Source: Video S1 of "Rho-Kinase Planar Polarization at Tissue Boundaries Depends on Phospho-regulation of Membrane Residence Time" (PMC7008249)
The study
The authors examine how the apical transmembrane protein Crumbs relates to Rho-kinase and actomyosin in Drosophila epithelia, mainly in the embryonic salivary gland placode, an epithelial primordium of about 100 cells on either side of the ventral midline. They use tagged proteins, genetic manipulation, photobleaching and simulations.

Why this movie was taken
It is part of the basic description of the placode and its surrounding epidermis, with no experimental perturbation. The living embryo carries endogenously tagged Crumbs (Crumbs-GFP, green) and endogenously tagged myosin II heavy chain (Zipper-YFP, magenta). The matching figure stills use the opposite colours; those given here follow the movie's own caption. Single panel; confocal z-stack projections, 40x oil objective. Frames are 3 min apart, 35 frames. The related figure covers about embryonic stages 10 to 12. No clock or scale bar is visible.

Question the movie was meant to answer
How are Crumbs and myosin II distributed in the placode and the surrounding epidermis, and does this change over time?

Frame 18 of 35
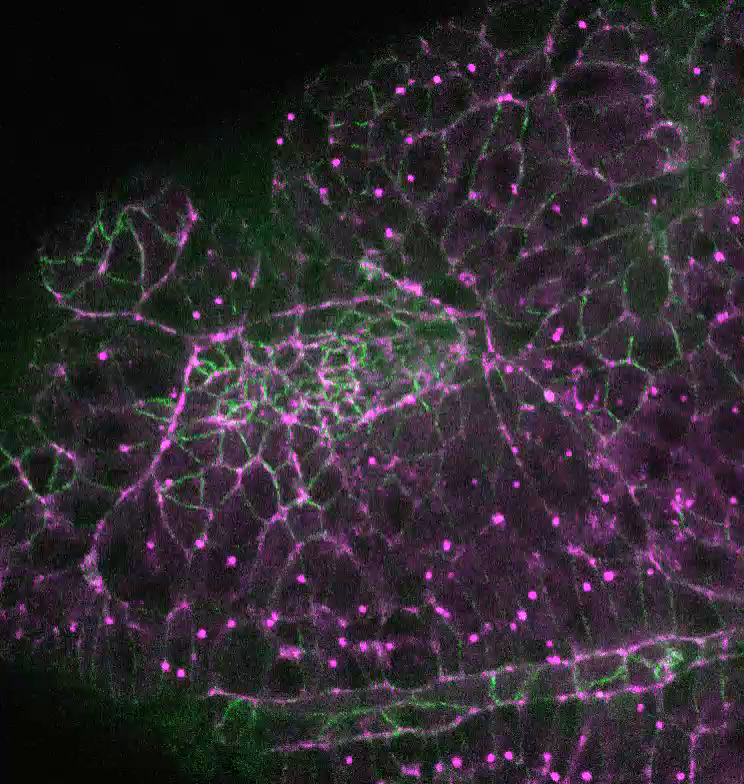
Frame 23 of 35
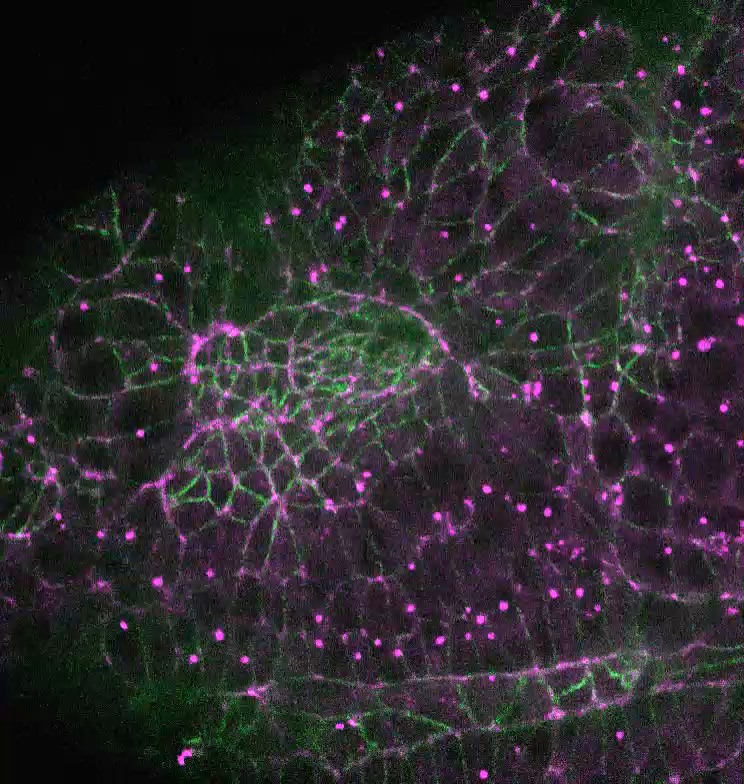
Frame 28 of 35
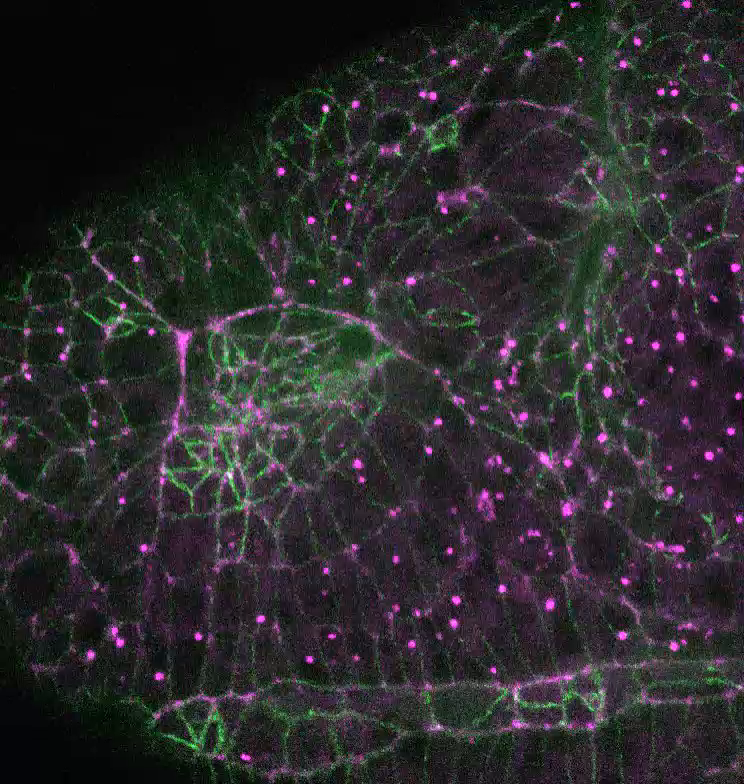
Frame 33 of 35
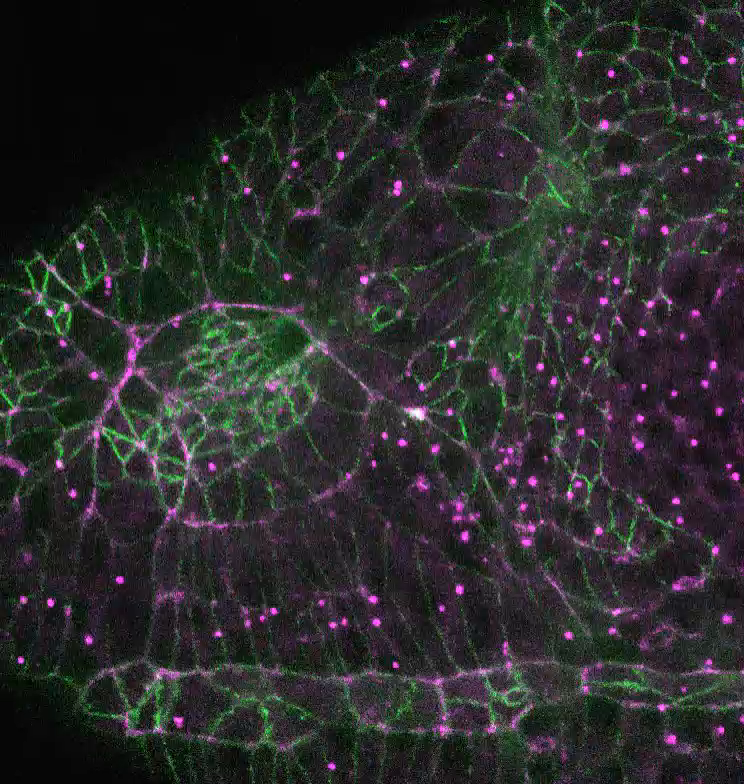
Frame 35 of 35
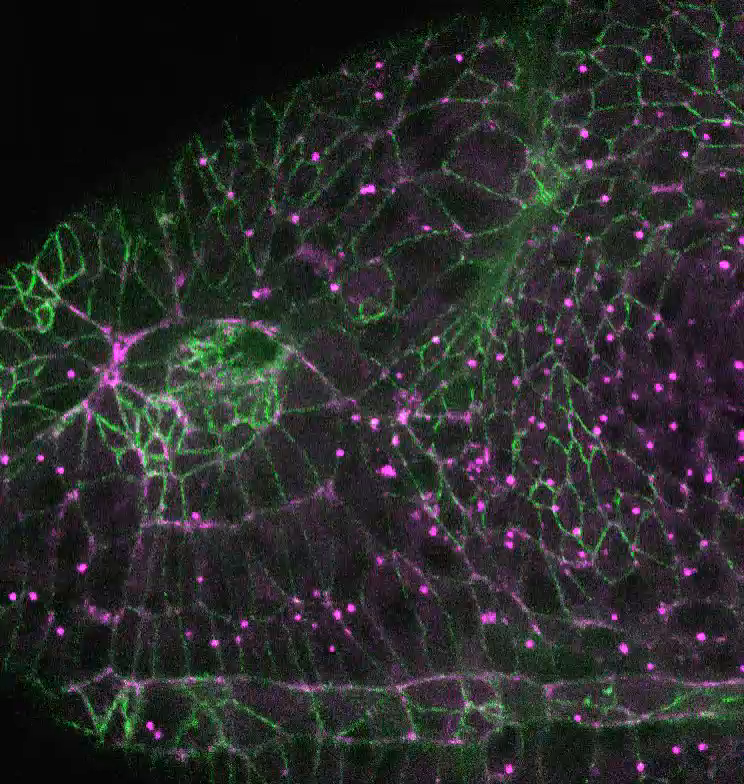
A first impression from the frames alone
The ventral boundary appears to be replaced outward: an early ventral myosin edge becomes an internal line, and a new arc forms several cell rows farther ventral. Frames: at about frames 17-21 a myosin line bounds the small-apex cells ventrally and tapers toward the pit. By about frames 22-29 a similar line lies inside the Crumbs-rich territory, with clear Crumbs-outlined cells ventral to it. From about frame 30 a separate, broken myosin arc forms farther out, with elongated cells between it and the small apices. Inference: the tissue may draw in cells in batches, using successive contractile borders (an inner constricting border and an outer fate border), rather than one ring simply shrinking. The notes treat the ventral edge as one late-completing boundary. Tracking is needed, because I am matching lines between frames by eye.

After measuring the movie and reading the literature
A second, outer myosin line below the placode
In one fly embryo, as the salivary gland sinks inward, a second contractile line strengthens nearer the embryo's midline, along different cell contacts from an earlier inner line.

What could not be tested comes first: there is one placode, no fate marker, no tension measurement and no single-cell tracking, and the two other movies are 45-second close-ups. One test also went against my first reading: Crumbs is not generally depleted on the outer arc.

As the placode invaginates at its dorsal-posterior pit, two myosin lines are seen on its ventral side. The first reader proposed that an early ventral border becomes internal and is replaced by one farther out.

The early line is real. At frames 17-22 it runs below the smallest apices and is much brighter than paths just ventral to it. But Crumbs-outlined cells already lay ventral to it at frame 17, at about 60% of the dorsal level, rising to about 84% by frame 29. It was an internal line at a partial Crumbs step that faded, not the outer border. Short myosin cables inside the placode are already known (PMC5338918). A fold may add to it after about frame 27.

The outer arc is a separate set of interfaces. Carried with the tissue, the nearest points of the two lines are 129 pixels apart at frame 24 and still 78 at frame 34. Faint aligned junctions exist by frames 24-25; myosin on them then rises by about 40% overall, while four of four control paths ventral to it do not rise. The rise is significant in the anterior and middle thirds, not the posterior. Myosin also rises well dorsal of the arc.

Crumbs on side junctions is higher dorsal than ventral of the arc in 34 of 36 segment-frames, and the difference widens with time. It is largest anteriorly, where Crumbs-rich cells push into the measured band, so part may be cell movement. Known work shows that cells at such a step lose Crumbs from the shared face and gather myosin there (PMC3562440). The step fits that rule; the missing depletion in two thirds of the arc does not. Passive alignment of stretched cells is a serious rival.

Cables around duct-forming cells are reported at a later stage (PMC10112930), and are the nearest match. The paper's own stills show both lines, but its outline is open ventrally and neither is marked. Control panels in Fig 6 show no clear ventral arc.

So there are two lines, not one moving border; cause, fate and batchwise intake remain untested. The next step is several embryos with duct and Fork head markers, tracked cell by cell.

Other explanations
(1) Passive alignment: pull towards the pit stretches one row, aligns its ventral ends, and myosin follows tension. For: elongated cells, early faint alignment, no general Crumbs depletion on the arc. Against: does not by itself give the one-sided Crumbs rise. About 35%, and can combine with the favoured account. (2) One ring shrinking, with shared interfaces. Against: the lines keep a gap of at least 78 px in 12/12 frames and are both visible at f25-29. About 5%. (3) Inner line only a fold edge in projection: tissue dorsal to it sinks and blurs at f26-31, and z is lost. Against: at f17-22 it is a discrete junctional line before that blur. About 20% as main cause. (4) Crumbs rise is Crumbs-rich cells moving into the measuring band, not a change in the arc's own cells. For: largest anteriorly, where such cells touch the arc. Against: a smaller rise in the other two thirds. About 35%; cell tracking is needed. (5) Bleaching, scaling or leak: frame-mean myosin signal falls (59 to 42), and the step survives leak subtraction. Under 5%. (6) Planned successive borders drawing in batches, as first proposed: internalisation was not followed and the first line was never the Crumbs edge. About 15%.

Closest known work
Nearest to the arc: PMC10112930 (opened), cables around cells forming the salivary duct during head involution; later stage, and no onset or Crumbs step in the passages seen. PMC3562440 (opened): Crumbs-anisotropy rule, and a ring made of parasegmental cables, a new dorsal section and the ventral midline cable, which shortens; no separate late ventral arc in the parts read, though its figures and movie were not viewable. Nearest to the inner line: PMC5338918 (opened), short intercellular myosin cables inside the placode and enlarged apices ventral to the pit. PMC6089598 (opened): short junctional cables and circumferential myosin. PMC8612734 (opened): cell behaviour depends on distance from the pit. PMC12043239 (opened): secretory and duct cells divided by EGF signalling. PMC12448320 (review, hit only, not opened). Left as new: the timing in one live embryo of a ventral arc on different interfaces from the earlier inner line, with a widening Crumbs difference across it.

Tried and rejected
Crumbs depletion on the whole arc: claimed first from mean arc against peak-selected side junctions; a like-for-like peak comparison supports it only in the anterior third, so dropped. 'Over 100 px apart to the end' came from mean y; the smallest gap is 78 px. Rigid registration was inadequate. Flow correlation near 0.92 measures fit, not tracking truth, so patch matching was added. Arc tracks before f24 cross themselves and were left out of the trends. Myosin also rises on paths 44-56 px dorsal of the arc (9 to 20, 13 to 31), so the rise is not unique to the arc on that side; those paths meet Crumbs-rich cells. P values come from autocorrelated frames of one embryo and are descriptive. Row counts are by eye.

